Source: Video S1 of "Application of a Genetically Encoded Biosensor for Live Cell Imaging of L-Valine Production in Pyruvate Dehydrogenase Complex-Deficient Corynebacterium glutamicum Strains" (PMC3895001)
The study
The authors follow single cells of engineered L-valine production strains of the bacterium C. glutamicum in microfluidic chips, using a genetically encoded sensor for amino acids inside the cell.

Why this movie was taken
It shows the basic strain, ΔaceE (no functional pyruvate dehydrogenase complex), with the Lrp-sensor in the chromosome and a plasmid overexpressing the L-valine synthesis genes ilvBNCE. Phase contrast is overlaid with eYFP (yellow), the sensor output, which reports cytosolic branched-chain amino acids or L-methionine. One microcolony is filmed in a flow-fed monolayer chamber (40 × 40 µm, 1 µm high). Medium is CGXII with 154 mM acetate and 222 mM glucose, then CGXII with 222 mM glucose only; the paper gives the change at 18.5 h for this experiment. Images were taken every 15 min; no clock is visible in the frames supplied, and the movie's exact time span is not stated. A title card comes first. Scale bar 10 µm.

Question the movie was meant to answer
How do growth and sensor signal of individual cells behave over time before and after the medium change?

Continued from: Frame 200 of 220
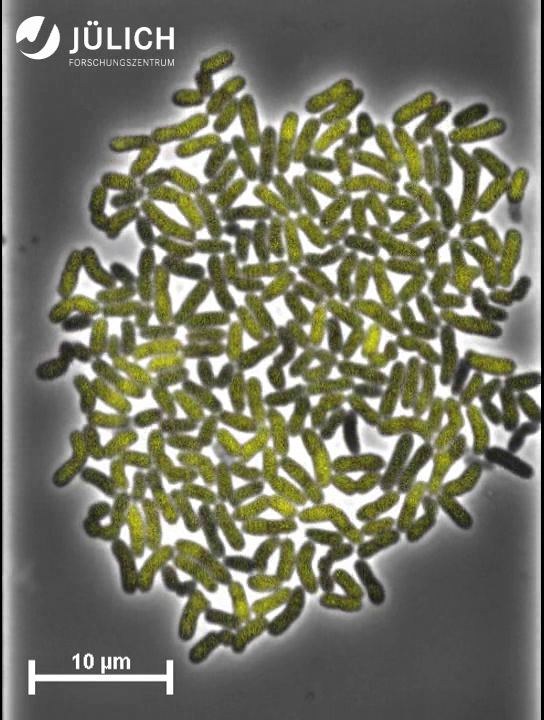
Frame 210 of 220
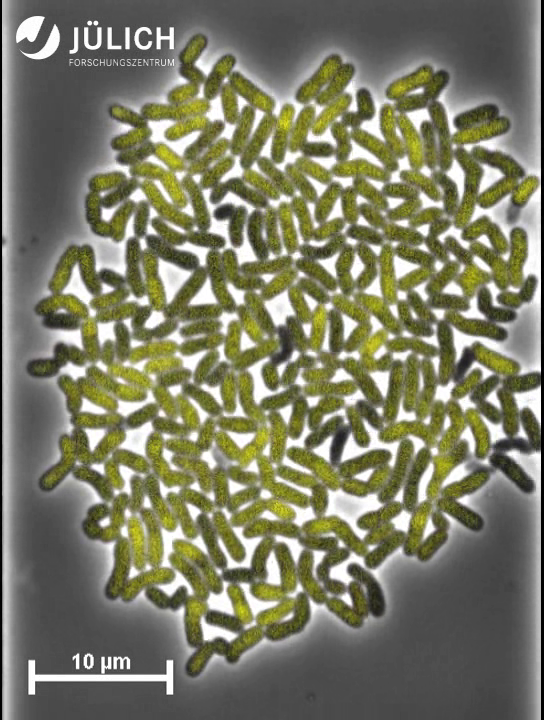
The colony keeps growing and dividing on glucose alone, with the sensor response now broadly uniform rather than still spreading. Its outline reaches about 5% farther along the chamber and slightly outward on the free flank, though hinging daughters again account for part of this. A weakly labelled interior cell straightens and then snaps into a V, which sharpens as the daughters push neighbours aside. In a lens-shaped pair near the far margin, a bright cell also splits, and its daughters stay bright.

A few of the strongest interior responders look somewhat dimmer, while moderate cells hold or gain signal. Dilution may now slightly exceed eYFP synthesis in those cells, or their amino acid pools may have eased, but the change is modest.

A bent cell near the colony centre becomes a third dense cell to lose its eYFP. It fades while most neighbours stay labelled, without dividing or clearly enlarging, which disfavours dilution and a display change. Leakage or acidification remains a guess, and some loss of viability is likely.

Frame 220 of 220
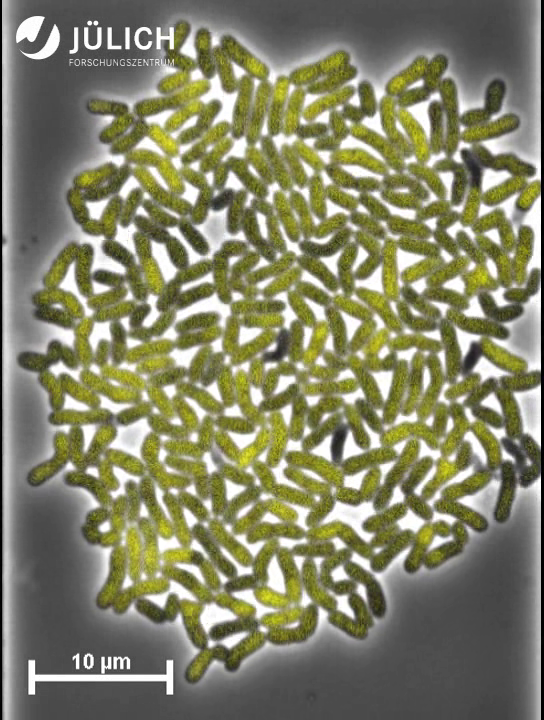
The colony ends the movie still growing slowly on glucose alone, with nearly all cells holding or gaining eYFP, so sensor output and division coexist. Its margin advances slightly again. A weakly labelled interior cell snaps into two between successive images, and its daughters splay apart beside a widening gap; another weak cell near the wall also hinges into a pair. The amino acid pool probably stays high while a small internal acetyl-CoA supply sustains growth.

The whole colony's eYFP dims together in a single image and is back, somewhat brighter, in the next; so abrupt and uniform a change is most likely an imaging fluctuation. Beyond it, average signal ends roughly 15–20% higher than at the start of the interval.

Near the wall, one half of a long bent cell loses its eYFP within about 30 min but stays dense, while the other half remains bright. A finished septum had probably sealed the two daughters apart. This again favours leakage or quenching over dilution.

Overall, acetate removal was followed by a rapid loss of growth, a near standstill of a few hours and then slow renewed growth, while a gradual, heterogeneous sensor response spread from a few cells to nearly all. The signal cannot measure secreted valine.

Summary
ΔaceE cells lack a working pyruvate dehydrogenase complex, so acetate is their main source of acetyl-CoA. With acetate and glucose, two cells grew to roughly 110 in about 18 h (frames 28–100), doubling about every 3.1 h. They divided by snapping and stayed almost entirely without visible eYFP. Times assume 15 min per frame, which fits the reported 18.5 h switch; each image is held for two frames, so events are timed to about 30 min.

After acetate removal (card at frame 101), growth fell within about 2–3 h and came almost to a standstill at frames 129–143 (about 4–7 h after the colony reappeared), when total cell area gained under 3%. It then resumed, fastest around frames 161–175 (doubling about 12 h), and slowed to roughly 20–25 h by the end. Cell area nearly doubled from frame 152 to 220 (about 17 h).

The Lrp-sensor response began in a few cells around frame 124, reached about half by frame 152 (about 10 h) and about nine in ten by frames 173–177 (15–16 h), then kept brightening. Because eYFP rose both during the standstill and during regrowth, cells must have been making more of it, which fits a larger internal amino acid pool, probably from pyruvate redirected to valine. A few cells lysed.

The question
The movie answers this clearly in kind but only partly in numbers. Before the switch, individual cells grew and divided with little or no signal (frames 28–100), except for a small, slow marginal cluster. Afterwards, growth nearly stopped and then returned at a lower rate, while signal rose gradually and unequally: scattered responders at frame 124, bright cells beside dark ones at 152, nearly all labelled by 182. Bright cells still divided, and brighter cells enlarged almost as fast as dim ones, so high signal did not require arrest. Limits are one colony, no clock, the card hiding the exact switch, uncertain display scaling, cells reaching the chamber wall late, and no control kept on acetate. The sensor does not measure secreted valine.

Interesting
1. Signal appeared before the switch in a barely growing marginal cell, and its cluster later stayed among the brightest (frames 84–152). Slow growth may raise the amino acid pool or simply concentrate eYFP. The observation is firm, the cause uncertain. Track lineages in many colonies, with a constitutive reporter as control.

2. Growth paused and then resumed without supplied acetate (frames 129–220). Cells may have adapted by making acetate through pyruvate:quinone oxidoreductase, perhaps sharing it with neighbours, although in other work this route cannot replace the missing complex (PMC4625470). In the companion movie of a strain also lacking *pqo* and *pgi*, the colony grew on for some 12 h after the card, then came close to a stop and did not restart. The pause and restart are firm, the route is a guess, because two genes differ there. Delete *pqo* alone, and vary flow rate to test sharing.

3. At least four dense cells lost eYFP (frames 184–220), three of them within about 30–60 min and one over a few hours, yet stayed phase-dark, unlike the pale lysed cells. Dilution is too slow to explain the fast losses; leakage through damaged membranes or acidification could, and such cells would be misread as non-producers. I am confident of the loss, not the mechanism. Add propidium iodide and a pH-insensitive fluorescent protein.

